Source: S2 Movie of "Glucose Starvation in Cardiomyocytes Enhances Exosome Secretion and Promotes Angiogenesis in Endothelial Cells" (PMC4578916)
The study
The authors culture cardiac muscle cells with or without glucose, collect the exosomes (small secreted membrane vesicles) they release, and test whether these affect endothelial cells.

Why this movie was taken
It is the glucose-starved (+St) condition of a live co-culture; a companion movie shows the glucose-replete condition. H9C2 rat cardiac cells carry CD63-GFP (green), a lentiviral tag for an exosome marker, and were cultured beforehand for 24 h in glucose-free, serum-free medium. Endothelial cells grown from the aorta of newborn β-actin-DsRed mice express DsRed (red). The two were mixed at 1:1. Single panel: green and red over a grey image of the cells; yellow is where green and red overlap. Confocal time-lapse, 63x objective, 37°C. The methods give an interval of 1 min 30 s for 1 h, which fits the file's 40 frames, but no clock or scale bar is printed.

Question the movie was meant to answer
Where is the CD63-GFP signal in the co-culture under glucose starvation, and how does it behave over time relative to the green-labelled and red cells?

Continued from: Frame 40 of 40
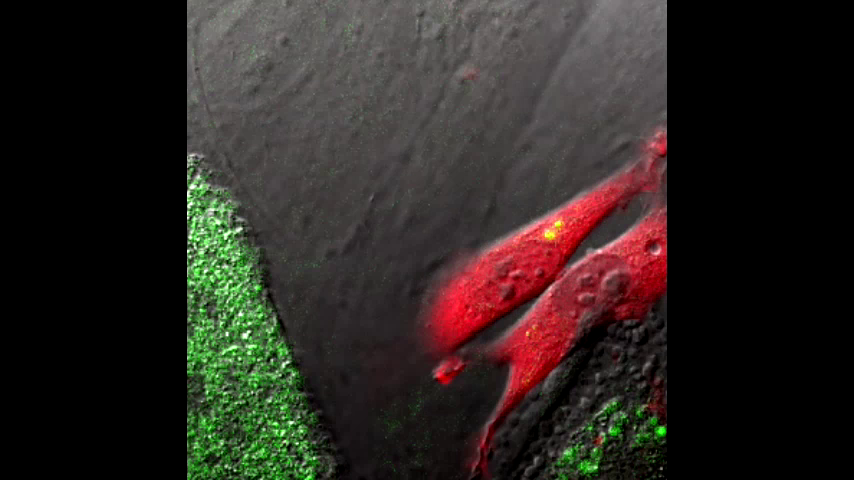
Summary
CD63-GFP labels the H9C2 endosome-to-exosome route, and DsRed identifies endothelial cells as possible recipients. Times assume 1.5 min per frame. At the start, one donor is packed with fine grains and another holds fewer, larger compartments; overlap spots already sit in endothelial cells. The view enlarges nearly twofold over the first 6 min, so growth then is not cell behaviour.

The endothelial pair then remodels continually, probably through actin protrusion and actomyosin contraction. The cells close up by about 10 min, open a cleft by 18 min and seem to consolidate contact at 25 min. The upper cell's taper retracts by 30–33 min and it re-spreads by 39–42 min. The cleft later widens again and is still open at 58 min. Ruffles along the edges usually last only minutes.

The upper cell's two overlap bodies move with its cytoplasm, pivot and change spacing, but end as two lobes. The large donor's total CD63-GFP stays steady while its grains lose their individual arrangement within about 10 min; the second donor's larger compartments shift more slowly.

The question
Partly answered. Under starvation, most CD63-GFP stays in the two H9C2 donors throughout, as fine grains in one and larger compartments in the other. Compact overlap spots lie within the outlines of DsRed endothelial cells from frame 1. The upper cell's pair travels with that cell (frames 18, 21, 23, 29 and 40), which supports an internal location. The lower cell's smaller spots brighten and fade; its brightest vanishes at frame 35 and does not return.

No frame shows CD63-GFP leaving a donor or entering an endothelial cell. The spots are compatible with uptake before filming. However, the inner upper body and, in many frames, the lower cell's brightest spot are also brighter in the DsRed channel than the cytoplasm around them, by more than donor compartments show in that channel. Concentrated DsRed or lysosomal autofluorescence therefore remains a serious alternative, alone or beside CD63-GFP. The glucose-replete companion movie also begins with overlap spots inside endothelial cells, so their presence is not specific to starvation; its contribution needs counts over many cells.

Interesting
1. The two overlap bodies stay near each other for about 54 min without demonstrable fusion. They may be late endosomes or lysosomes held in one cytoplasmic region. In other work, tetrameric DsRed forms aggregates in most organs of DsRed mice (PMC5342341) and red fluorescent proteins resist degradation and accumulate in lysosomes (PMC9385206), so identity is uncertain. LAMP1 or Rab7 labelling, z-stacks and DsRed cells cultured without donors would test this.

2. Endothelial contacts open and close within minutes, and ruffles carry no visible overlap signal. Junctions may be immature, and ruffling may drive fluid uptake. The cycling is clear, the mechanism a guess. VE-cadherin and actin reporters, fluorescent dextran and Rac or PI3K inhibitors could test it.

3. A DsRed-channel spot brightens in the second donor at about 41–48 min and persists, moving with nearby CD63-GFP compartments. It may be an engulfed or overlying endothelial fragment, or autofluorescence entering focus. The rise is clear, transfer from endothelium to donor a guess. Z-stacks and donors cultured alone would distinguish these.

4. Faint green specks gather in one fixed patch between the large donor and the pair, most clearly in frames 29–32, 34 and 40. A weakly expressing thin cell or deposited vesicles are worth considering, with low confidence. Untagged donors and higher-sensitivity imaging would help.

